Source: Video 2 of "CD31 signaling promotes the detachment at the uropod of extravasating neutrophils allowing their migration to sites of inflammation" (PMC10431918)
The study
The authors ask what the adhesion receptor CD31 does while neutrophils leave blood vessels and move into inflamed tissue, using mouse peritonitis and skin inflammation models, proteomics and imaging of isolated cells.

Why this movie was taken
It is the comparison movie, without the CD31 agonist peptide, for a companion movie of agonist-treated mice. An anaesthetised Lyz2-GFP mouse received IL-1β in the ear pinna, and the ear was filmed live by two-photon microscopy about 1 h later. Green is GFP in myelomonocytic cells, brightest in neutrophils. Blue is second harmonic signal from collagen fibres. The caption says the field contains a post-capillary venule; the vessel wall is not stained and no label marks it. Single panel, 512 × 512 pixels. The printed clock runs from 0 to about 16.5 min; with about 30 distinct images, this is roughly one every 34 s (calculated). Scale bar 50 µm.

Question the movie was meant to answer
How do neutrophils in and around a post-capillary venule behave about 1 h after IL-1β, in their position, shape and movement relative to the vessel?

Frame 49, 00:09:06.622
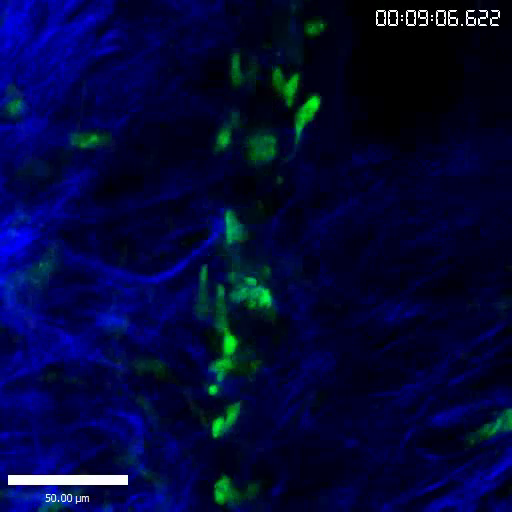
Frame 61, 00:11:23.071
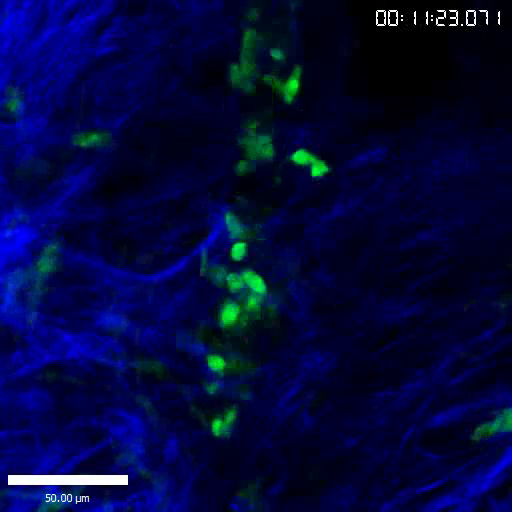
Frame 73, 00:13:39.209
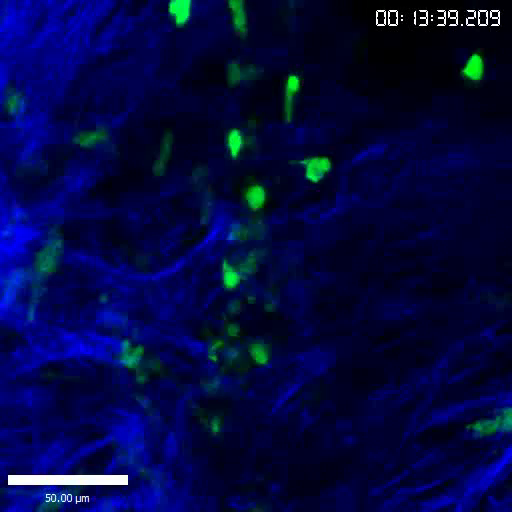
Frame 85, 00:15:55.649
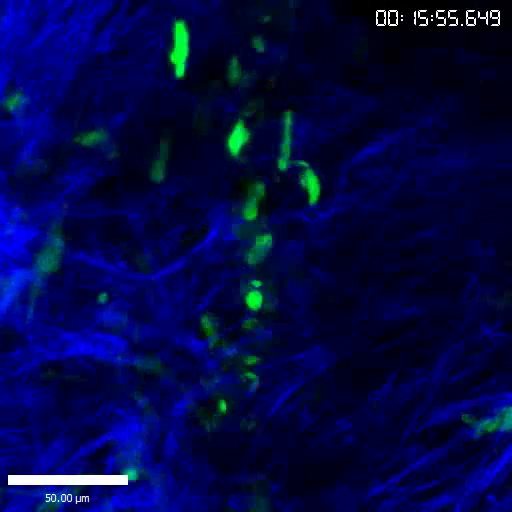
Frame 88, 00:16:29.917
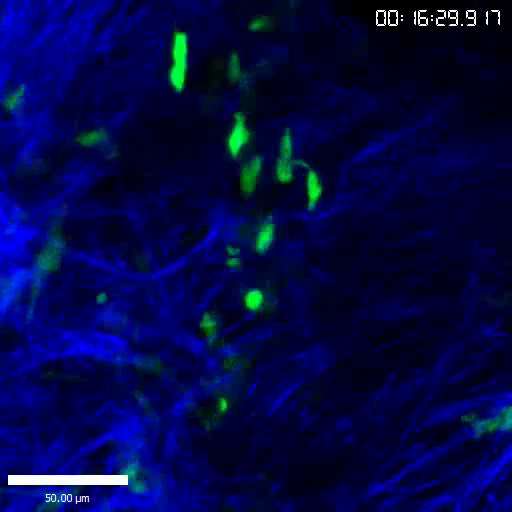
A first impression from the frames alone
Two adherent cells appear to crawl in opposite directions in the same venule segment at the same time. Seen: from 14:13 a bright compact cell on the row side appears at successive positions along the axis. The steps are roughly 4, 5, 10 and 10 µm per 34 s image, and the cell stretches and dims as it goes. Over the same images the narrow crawler on the opposite wall advances about 5 µm per image the other way. The notes described opposite directions at different times; here they overlap in one segment. Known: flow is far faster than this, so these speeds fit adhesive crawling. Inference: one flow direction or one axial chemokine gradient cannot set both paths, so local wall cues, different layers (luminal versus perivascular) or random polarity are more likely. Caveat: the identity of the row-side cell rests on stepwise matching in a lumen where cells turn over.

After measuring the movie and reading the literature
Neutrophils creep opposite ways along one inflamed venule
Late in the movie one white blood cell creeps down one side of an inflamed vessel while a faint cell on the other side, and probably one inside, creep up; because the two clear creepers lie on or outside the vessel outline drawn by the authors, this looks like ordinary crawling in the vessel wall, not two cells in the blood stream moving with and against flow.

Neutrophils that stick to an inflamed venule crawl before and after crossing its wall. The first reader saw two that seemed to crawl oppositely in one segment during the last two and a half minutes. This is one pair in one movie, and only one of its two cells is securely tracked.

The downward cell is real. A thin cell at the right wall lengthens, then slides down 4-8 µm per 34 s image, overlapping its previous position by 0.44-0.67. Drift is below half a pixel per image.

The upward cell is less certain. A spot in the corridor steps up about 6, 6, 8 and 12 µm, lengthening and finally dimming. Overlap is 0.13-0.30, then 0.01 at the last step. The overlap tracker did not return it, and shuffled image order makes an equally long upward chain about one time in twenty. I put it at about 60% one cell.

Opposition does not rest on that spot alone. A faint cell left of the vessel, L-shaped with one limb at the lumen edge in frames 61-64, moves up until frame 79. In three intervals (frames 70-79) it moves up while the right cell extends down. After that the faint cell is lost, so it is not shown moving up while the right cell moves fastest.

Position changes the meaning. The authors' Fig. 4 outline, mapped by eye, puts the right cell on or just outside the wall, the faint cell outside, and the spot inside. An earlier narrow cell in the right position is arrowed by the authors as extravasating. The reported pair probably sits in two layers, one luminal and one perivascular, where blood flow need not steer both. That fits the reader's 'different layers' alternative rather than two cells facing one flow. Layer, flow direction and steering cue are untested: no wall label, plasma tracer or depth slices.

In the agonist-treated venule of Video 3, 13 wall-side cells move up and 12 down, both directions being present in 21 of 59 intervals. This covers wall-side cells only.

The source paper reports crawling along venules and shows this field; I found no statement on direction. Nearest in print, perivascular neutrophils turn frequently between entry and exit sites (PMC6456621), and skin neutrophils crawl in capillaries with and against flow (PMC4192594). What remains is one more example, in IL-1β-treated ear skin, of a known behaviour.

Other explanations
(1) Row-side positions are different cells in a busy lumen. FOR: overlap 0.01 at the last step, 34 s sampling, other bright spots vanish or appear within one image, chain test about 5%, not returned by the overlap tracker. AGAINST: regular spacing, lengthening, 0.13-0.30 overlap at the other 3 steps. About 40%. (2) Both cells luminal, one with and one against flow. FOR: luminal crawling both ways is published. AGAINST: narrow cell on or outside the outline. Flow direction not readable. About 15-20%. (3) Separate vessels. AGAINST: one continuous corridor, about 66 px (27 µm), outlined by the authors as one vessel. About 5%. (4) Drift or repeated frames: excluded. (5) Slow passive or stop-and-go drift of the row-side cell: 10-21 µm/min is far below ordinary rolling (established knowledge), but not excluded at 34 s sampling.

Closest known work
Nearest, PMC6456621 (opened passages): two-photon LysM-GFP cremaster venules; many neutrophils crawl perivascularly for over 20 min, with 'frequent turning of direction' between distant entry and exit hotspots. Same: wall-layer crawling without a fixed direction. Differs: tissue and stimulus. PMC4192594 (opened passages): mouse skin, neutrophils crawl 'back and forth' in capillaries, 'moving with and against flow of blood' (Video S3). Differs: capillaries under 10 µm, S. aureus bead. PMC9672103 (opened passages): abluminal paths along pericytes toward mast cells, a local cue. PMC10651737 (opened passages): review; neutrophils on ICAM-1 go downstream, upstream if Mac-1 is blocked. PMC6303217 (opened passages; abstract): sub-endothelial crawling; no direction statement found. PMC3448630: abstract only. Left as new: only the example, opposed wall crawlers in IL-1β-treated ear skin.

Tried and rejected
Drift and repeated frames rejected. The chain-versus-shuffle test went against a special upward path: up and down both exceed chance over the whole movie (p about 0.01 or less); the late window gives p 0.03-0.05 for up and 0.23 for down. Flow direction could not be read from maximum projections. Lumen overlap tracking gave 6 slow upward and 1 downward movers at about 2 µm per image, too close to shape change to use, and missed the row-side cell, though it recovered both wall cells. Left-wall cell could not be followed after frame 79. First rotation of Video 3 had the wrong sign and was redone.

